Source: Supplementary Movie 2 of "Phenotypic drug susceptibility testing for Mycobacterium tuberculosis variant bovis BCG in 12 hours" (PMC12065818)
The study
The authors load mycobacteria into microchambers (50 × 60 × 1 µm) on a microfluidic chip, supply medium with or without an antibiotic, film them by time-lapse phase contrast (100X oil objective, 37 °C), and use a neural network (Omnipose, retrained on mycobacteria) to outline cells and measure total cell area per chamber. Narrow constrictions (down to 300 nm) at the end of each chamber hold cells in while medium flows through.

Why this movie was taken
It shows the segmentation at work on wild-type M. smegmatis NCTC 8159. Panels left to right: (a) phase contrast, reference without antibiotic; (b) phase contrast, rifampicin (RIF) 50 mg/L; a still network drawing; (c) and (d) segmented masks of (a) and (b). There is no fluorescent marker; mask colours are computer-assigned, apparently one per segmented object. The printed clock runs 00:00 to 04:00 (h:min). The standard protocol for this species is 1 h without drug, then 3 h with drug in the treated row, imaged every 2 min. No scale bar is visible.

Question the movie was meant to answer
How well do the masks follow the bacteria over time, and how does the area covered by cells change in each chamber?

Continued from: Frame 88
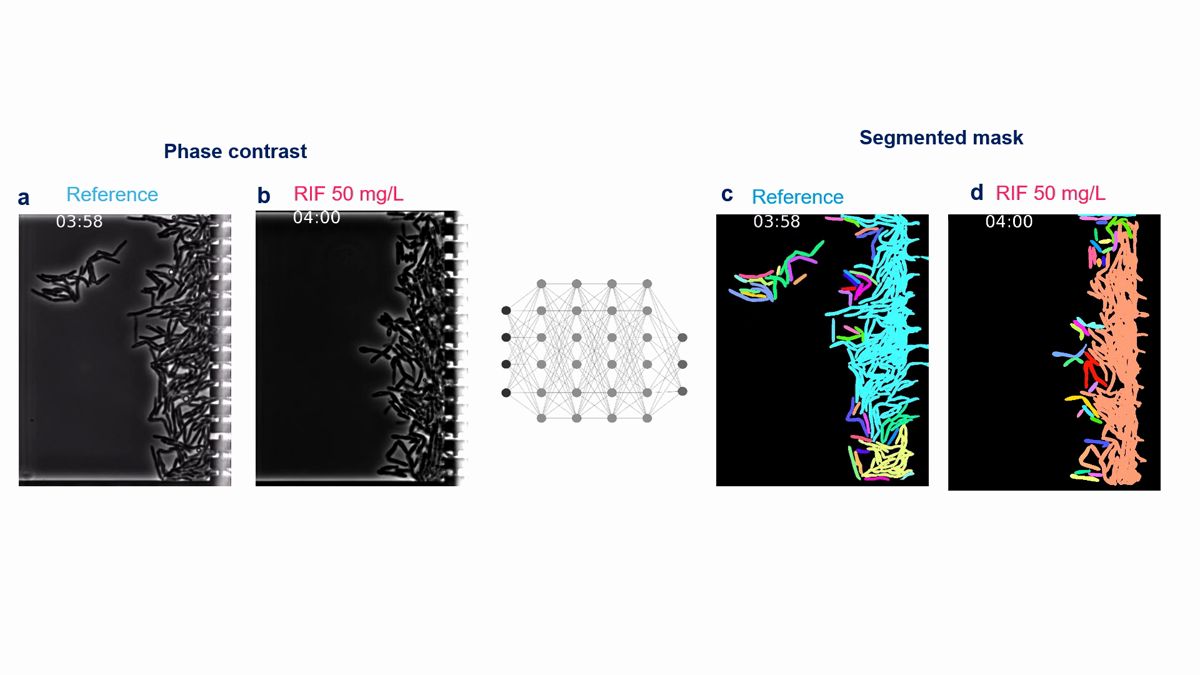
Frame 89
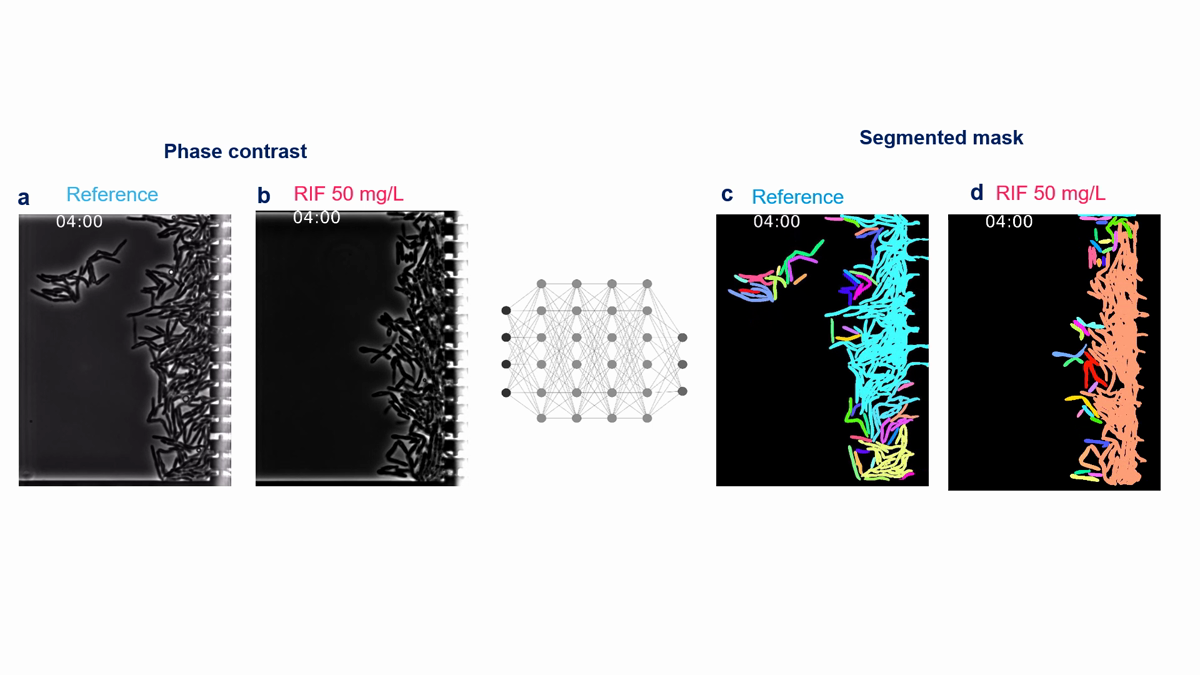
The reference cells show no clear movement in this last two-minute step. The open-space group and the pale upright rod at the bank's edge hold their positions. At a typical three-hour doubling time, two minutes would add less than 1% to cell length, too little to see here, so stillness does not mean growth has stopped. It also suggests that the larger folds seen earlier were episodes rather than constant jostling. The RIF panel already showed 04:00, so it adds no new evidence about the drug.

Several reference labels regroup around unmoved rods, some joining at mid-bank and others splitting lower down. This directly shows that label changes need not mean division, whereas the outlines stay stable. Some reference outlines also run into the constrictions; these could be cells lodged there or channel edges mistaken for cells, which would slightly bias area. The overall contrast supports growth inhibition by rifampicin. The pale rods suggest that some treated cells died, but the fate of the dense, arrested ones is open.

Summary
M. smegmatis* rods lengthen, probably by inserting wall near their poles, and push neighbours into a bank held by the constrictions. Daughters often stay attached, so growth also bends and folds groups. During 00:00–01:00 cells in both chambers grew alike, by about a fifth in covered area, consistent with a drug-free first hour under the standard protocol. Reference cells then grew steadily to 2.4 times their starting area, doubling in roughly 3.2 h, and kept hinging: an elbow formed by 01:48 and its outer arm folded back by 02:58, while the open-space group lengthened, bent and refolded until 03:54. RIF cells kept pace until about 01:30, fell behind by 01:58, peaked at about 1.57 times their start near 02:38, then fell to 1.4 times by 04:00. The RIF fork stayed in place, but edge groups still shifted abruptly, and several cells turned pale from about 03:20, probably leaking or lysing. Rifampicin blocks RNA polymerase, so existing RNA and proteins probably supported growth before supply failed. Dense arrested cells may be alive or dead.

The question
The movie answers partly. The mask outlines follow the banks, protruding rods and folding open-space group well by eye, as 02:26, 03:30 and 04:00 show, but they also keep outlining pale, possibly dead cells. The labels do not follow individual bacteria: one label covers most of the RIF bank from the start and most of the reference bank by 03:30, and labels regroup around unmoved cells. Outlined area rises throughout in the reference. In the RIF chamber it rises equally at first, slows after about 01:30, peaks near 02:38 and then declines by about 12%. No hand-drawn outline is shown, so accuracy is unmeasured. Unequal starting numbers, crowding, possible overlap and having one chamber per condition also limit the comparison.

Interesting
First, RIF cells show no slowing for about half an hour after the expected drug entry at 01:00 and stop gaining area only after about 1.6 h. Existing protein, slow drug entry or Arr could explain the lag. I am confident of the slowing, less of when the drug arrived. Logged drug arrival, a nascent-RNA reporter and an *arr* deletion would separate these causes.

Second, RIF area declines while single edge cells fade within one time step, at about 03:20–03:26, 03:36 and 03:50. Lysis would explain both, but slippage out of the layer, closer packing or missed outlines could add to the decline, and one untreated cell also fades at 03:16. I am confident of the fading, less of its cause. A membrane-integrity dye, a cytoplasmic fluorescent protein and regrowth after washout would test it.

Third, mask projections reach into the constrictions more often by 02:26 than at 00:00 in both chambers; they keep extending in the reference but recede in the RIF chamber by 04:00. That difference favours cells in the channels over traced channel edges, though I am unsure. Empty-chamber controls and a cytoplasmic fluorescent protein would decide; a polar wall label could then test growth under confinement.

